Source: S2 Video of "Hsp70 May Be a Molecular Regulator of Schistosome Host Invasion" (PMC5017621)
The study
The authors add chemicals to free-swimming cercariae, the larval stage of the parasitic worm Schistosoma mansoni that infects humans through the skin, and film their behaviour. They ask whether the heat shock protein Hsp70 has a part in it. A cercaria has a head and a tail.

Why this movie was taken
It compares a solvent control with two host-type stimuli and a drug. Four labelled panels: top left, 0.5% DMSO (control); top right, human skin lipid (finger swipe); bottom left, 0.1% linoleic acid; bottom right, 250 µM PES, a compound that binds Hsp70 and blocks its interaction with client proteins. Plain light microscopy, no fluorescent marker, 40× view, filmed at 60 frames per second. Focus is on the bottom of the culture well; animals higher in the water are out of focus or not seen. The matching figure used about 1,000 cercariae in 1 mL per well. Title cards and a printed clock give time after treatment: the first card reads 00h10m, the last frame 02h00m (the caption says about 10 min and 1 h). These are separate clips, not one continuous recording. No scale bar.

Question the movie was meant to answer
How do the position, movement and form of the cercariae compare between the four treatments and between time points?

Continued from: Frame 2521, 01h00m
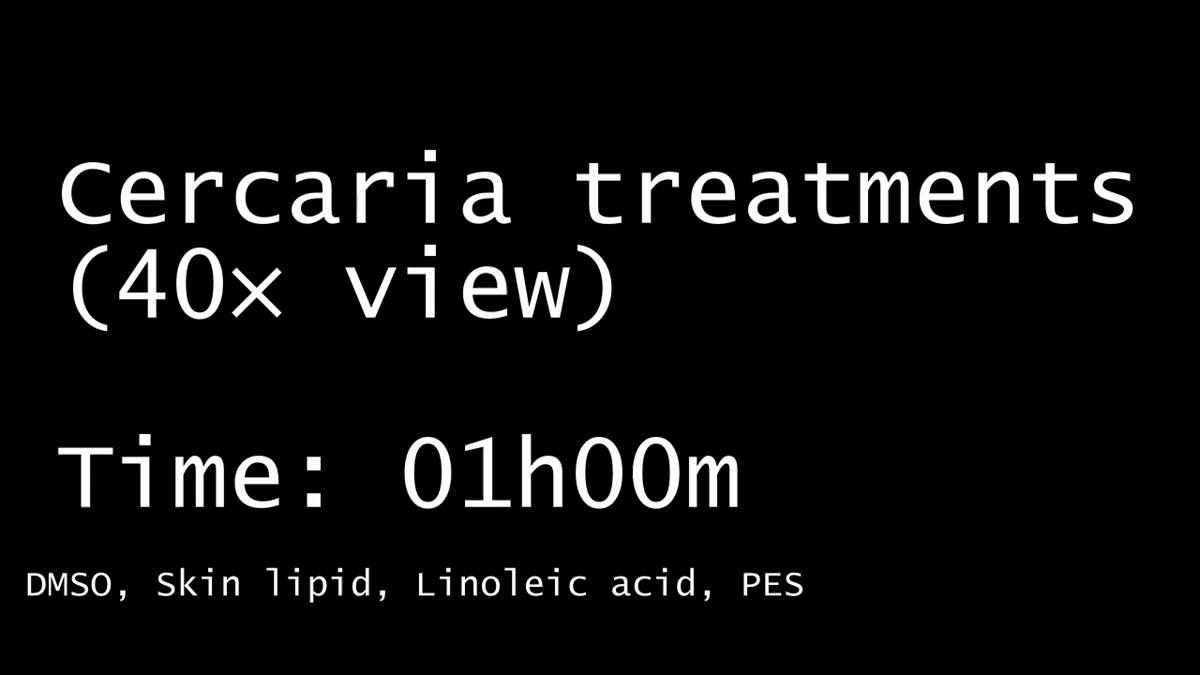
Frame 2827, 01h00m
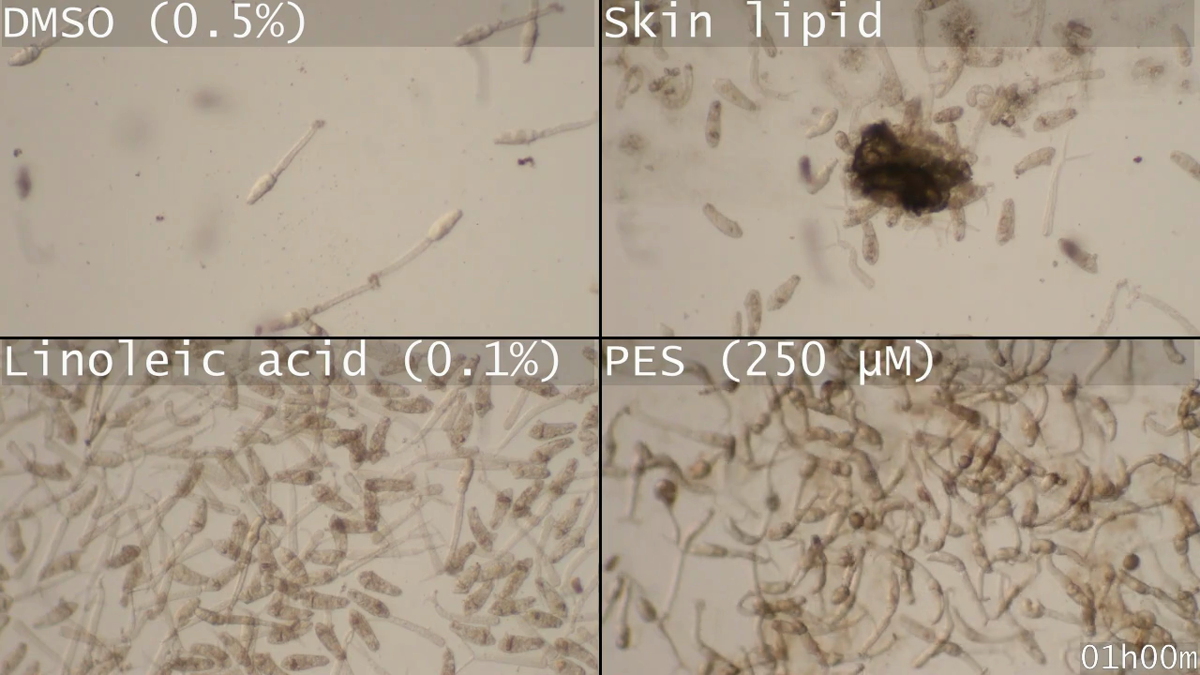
By one hour, larvae in both lipid treatments have lost tails on a large scale; tail loss that involved a few bodies at 22 minutes is now widespread. In skin lipid, short oval heads without tails lie around the clump, with loose forked tails among them. In linoleic acid, similar heads pack the bottom among pale, apparently separate tails, although some larvae remain whole. In other work, tail loss accompanies transformation toward the schistosomulum, but it also follows injury, so shedding alone does not prove healthy transformation, especially in concentrated linoleic acid.

DMSO larvae remain sparse, straight and intact, so time and solvent alone do not cause this.

PES larvae stay crowded, but most traceable tails are still attached and curved, and many heads are now dark, rounded knobs. Their response therefore diverges from the lipid one: PES probably alters muscle activity without efficient shedding, or harms the larvae. Whether they still move cannot be judged from this view.

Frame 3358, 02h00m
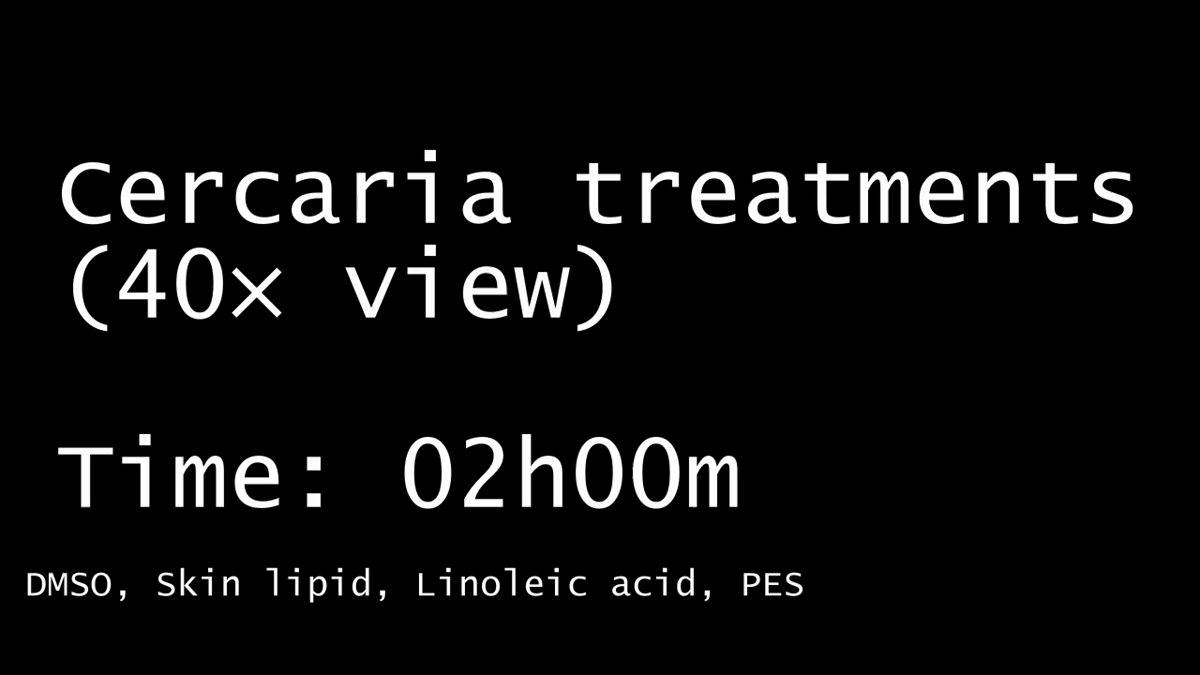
At one hour the tailless heads lie nearly still, while larvae that keep their tails remain active in every treatment. In linoleic acid, almost all heads stay in place and shape, yet a few intact larvae among them still bend, and one folds its head over late in the clip. Shed heads were moving at 22 minutes, so losing the tail does not itself stop them; the quiet came later. Newly transformed schistosomula may be sluggish, but concentrated fatty acid can also be toxic, so injury stays a serious alternative.

In skin lipid, isolated heads hold position and the loose tails lie inert, while tailed larvae still arrive. Three come down from the water above during the clip: one settles against the clump, one near it and one farther along the bottom, each shortening or extending its head. The response is therefore not synchronous.

PES larvae still carry most of their tails, and heads and tails bend and change place throughout, so the dark, knobbed heads do not mean collapse. The crowd now takes longer to rearrange than at 35 minutes, perhaps through tangling or waning drive.

In DMSO, two resting larvae that touch each other lift off almost together, beat their tails, and are back in focus within a second: the intermittent bursts of a normal cercaria. The two-hour card shows no animals.

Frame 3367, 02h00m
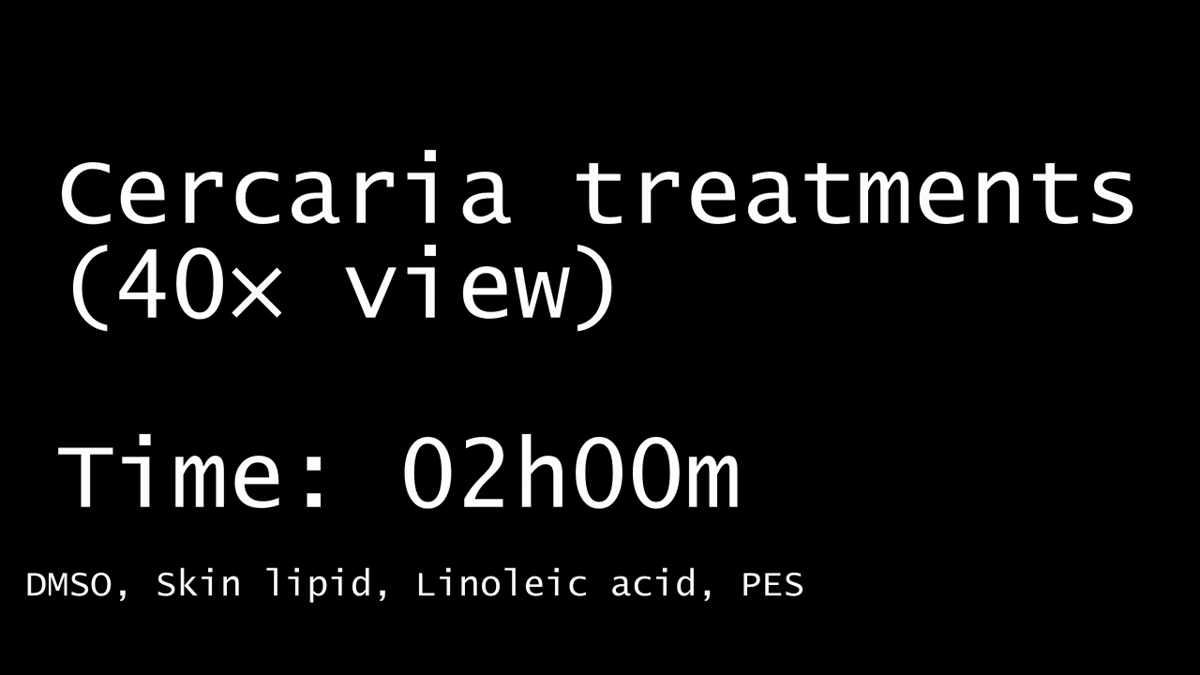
No larva is in view, because the two-hour title card is still showing, so this interval adds nothing about how the cercariae changed in the second hour. The one-hour readings stand: tail loss with near-stillness in linoleic acid, uneven shedding in skin lipid, mobile larvae with most tails attached in PES, and intact larvae in DMSO.

What remains open is whether these states are stable. If the still linoleic acid heads are quiet young schistosomula, they should keep clean outlines and show occasional stretching or contraction at two hours; if injured, they should stay motionless and perhaps darken or break down. If PES only delays shedding, loose tails should become common. If it drives muscle activity apart from shedding, tails should stay on while movement continues, and cumulative toxicity should weaken that movement.

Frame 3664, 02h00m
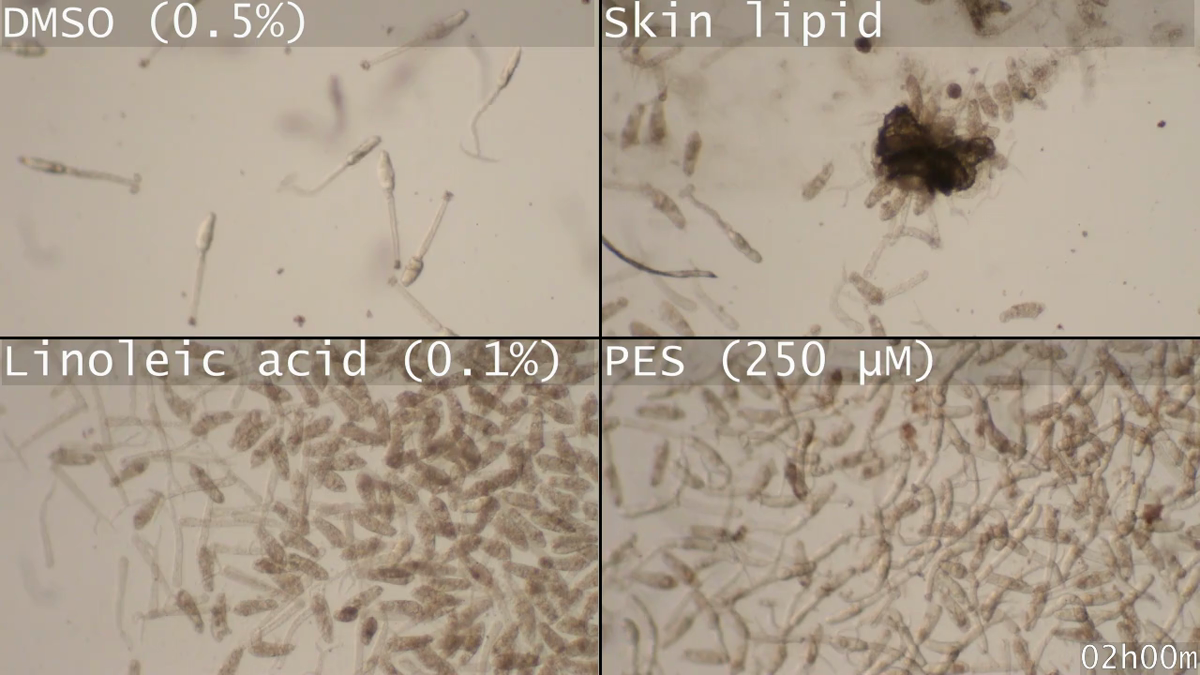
By two hours PES cercariae have also begun losing tails in numbers. Tailless oval or elongated bodies lie among long, pale, apparently separate tails, most clearly at the thinner edge of the crowd, although overlap hides many tail junctions elsewhere. My one-hour reading of PES as muscle activity without efficient shedding was therefore too strong: delayed shedding now fits better. Perturbing Hsp70–client binding could release part of the invasion programme slowly, but cumulative injury can also detach tails, and a few dark, reddish-brown bodies may be dying.

Linoleic acid larvae are now almost all packed, tailless heads with mostly intact outlines, which argues against widespread breakdown but does not show they are alive. In skin lipid, short bodies fringe the clump without visible tails, so attachment and shedding have probably gone together there; at least one larva nearby still keeps its tail.

DMSO larvae remain straight and intact, so time and solvent still do not explain the shedding. Whether PES larvae still move cannot be judged from this view.

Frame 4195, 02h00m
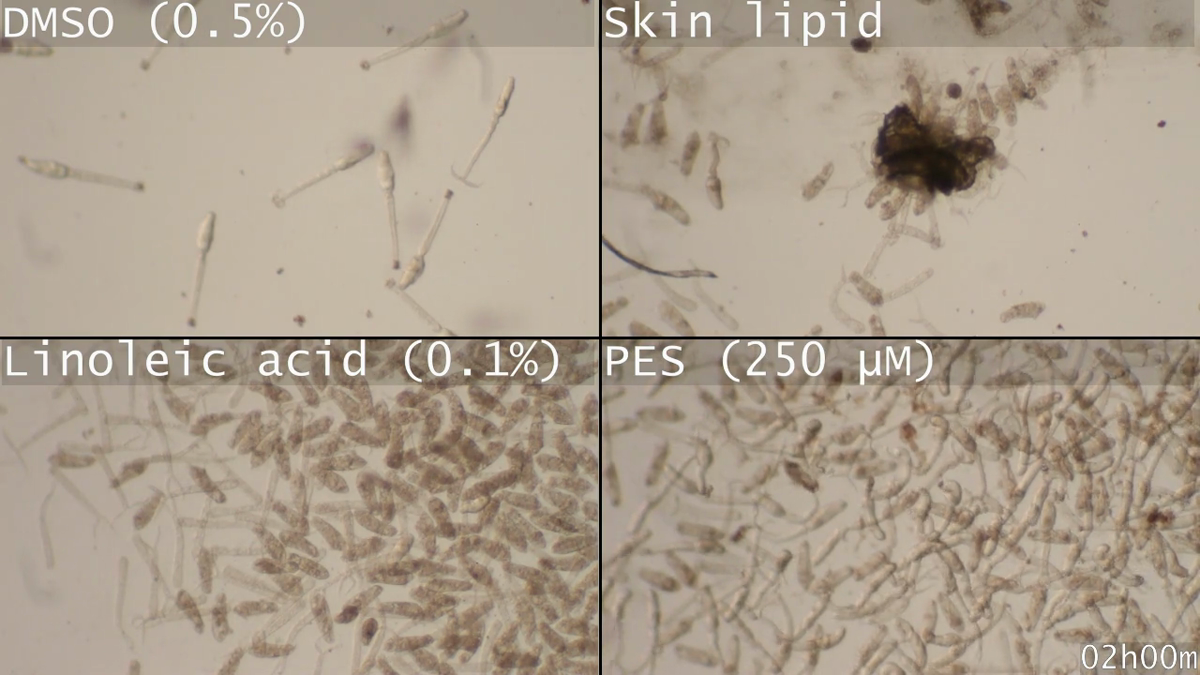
PES cercariae have slowed by two hours but still have working muscles: about a quarter of the field now changes within a second, against nearly half at one hour. The movement comes mainly from slender larvae and tails that bend and reposition through the crowd, whereas most tailless bodies at its thinner edge hold place and shape. Tail loss here therefore goes with quiet, as it does in the lipids. General death is unlikely and delayed, partial invasion is compatible, but local injury remains possible. One reddish-brown body stays fixed and another shifts only slightly while neighbours move around them, so these are probably dead larvae or debris.

Linoleic acid heads show no clear stretching or contraction; over eight seconds most move by less than a fiftieth of a body length, and the tails beside them lie inert. Clean outlines with this stillness still fit either quiet young schistosomula or killed larvae, so heavy shedding alone cannot show successful transformation.

In skin lipid, one tailed larva lying among shed heads, away from the clump, keeps working to the end: it lifts out of focus, drops back and repeatedly shortens and extends its head, while the tailless bodies hardly move. DMSO larvae flex and straighten intact tails, with others moving above them, so the controls retain normal motor function.

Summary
A cercaria uses its tail to swim and its head muscles, suckers and glands to invade. In other work, skin fatty acids trigger creeping, gland release, tail loss and surface remodelling. Here DMSO larvae stayed straight and intact for two hours, resting, bursting briefly off the bottom, settling and flexing.

Skin-lipid larvae gathered at a dark clump from 10 minutes, and one near it cycled its head short and long. A short, moving body without a visible tail was present by 22 minutes. Tailless heads and loose tails were common by one hour, while tailed larvae still arrived. Linoleic acid larvae curled at 10 minutes; a few had shed by 22 minutes and those heads moved vigorously; by one hour most were tailless and nearly still, and at two hours almost all were packed heads.

PES larvae at 10 minutes cycled their heads, yet several still lifted off the bottom. They crowded low at 22 and 35 minutes, in constant motion; many heads were dark and rounded by 35 minutes. Most traceable tails remained at one hour, many were lost by two, and movement had fallen by almost half. Disturbed Hsp70–client binding may release part of the invasion programme, but injury or off-target effects remain possible: PES attaches covalently to cysteines of human Hsp70 (PMC7948744), so it may react with other proteins.

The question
The movie answers this partly. Position: PES larvae crowd low by 22 minutes, linoleic acid larvae do so by one hour, skin-lipid larvae gather at the clump, and DMSO larvae remain mostly sparse in focus. Movement: the share of the field changing within a second is 45–48% in PES from 22 minutes to one hour and 26% at two hours; in linoleic acid it falls from 13% at 22 minutes to 8, 1.5 and 0.2%. Skin-lipid larvae slow unevenly, and DMSO stays at 2% or less. These shares also depend on crowding. Form: shedding begins by 22 minutes in linoleic acid and probably in skin lipid, is widespread in both by one hour, comes later and less completely with PES, and is not clear in DMSO.

PES therefore resembles the lipids in head cycling, settling and eventual shedding, but differs in timing and motility. Companion films support this: a second PES sample was almost all tailless at two hours, and low magnification shows PES larvae gathering in patches. Such patches, bottom focus and separate clips prevent reliable counting or tracking, and viability and Hsp70's role are untested.

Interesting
1. Shed heads are active early and quiet late: tailless linoleic acid bodies bend and stretch at 22 minutes, but tailless heads are nearly still at one and two hours, while larvae with tails keep moving in skin lipid and PES. Quiet may be the resting state of a new schistosomulum, or delayed toxicity. I am confident of the contrast, not the cause. Tracking single shed heads with a viability dye, then washout and culture, would test it.

2. Dark, rounded PES heads are common at 35 minutes and one hour, but paler, elongated bodies predominate at two hours. This may be reversible contraction or gland emptying, though different larvae may have been sampled. Confidence is low to moderate. Tracking single larvae with a gland stain and measuring released protease would separate these.

3. In linoleic acid at two hours, heads pack densely while many pale tails lie at the crowd's edge. The companion PES sample packs its tailless bodies too, so the lipid itself is not required. Insoluble gland secretions glue linoleic-acid-stimulated cercariae of a related species to glass (PMC5351870), so heads may stick after gland release, or swirling may have sorted heavier heads from tails. The cause is uncertain. Continuous whole-well filming with a gland-product stain, and killed heads and detached tails as controls, would test it.

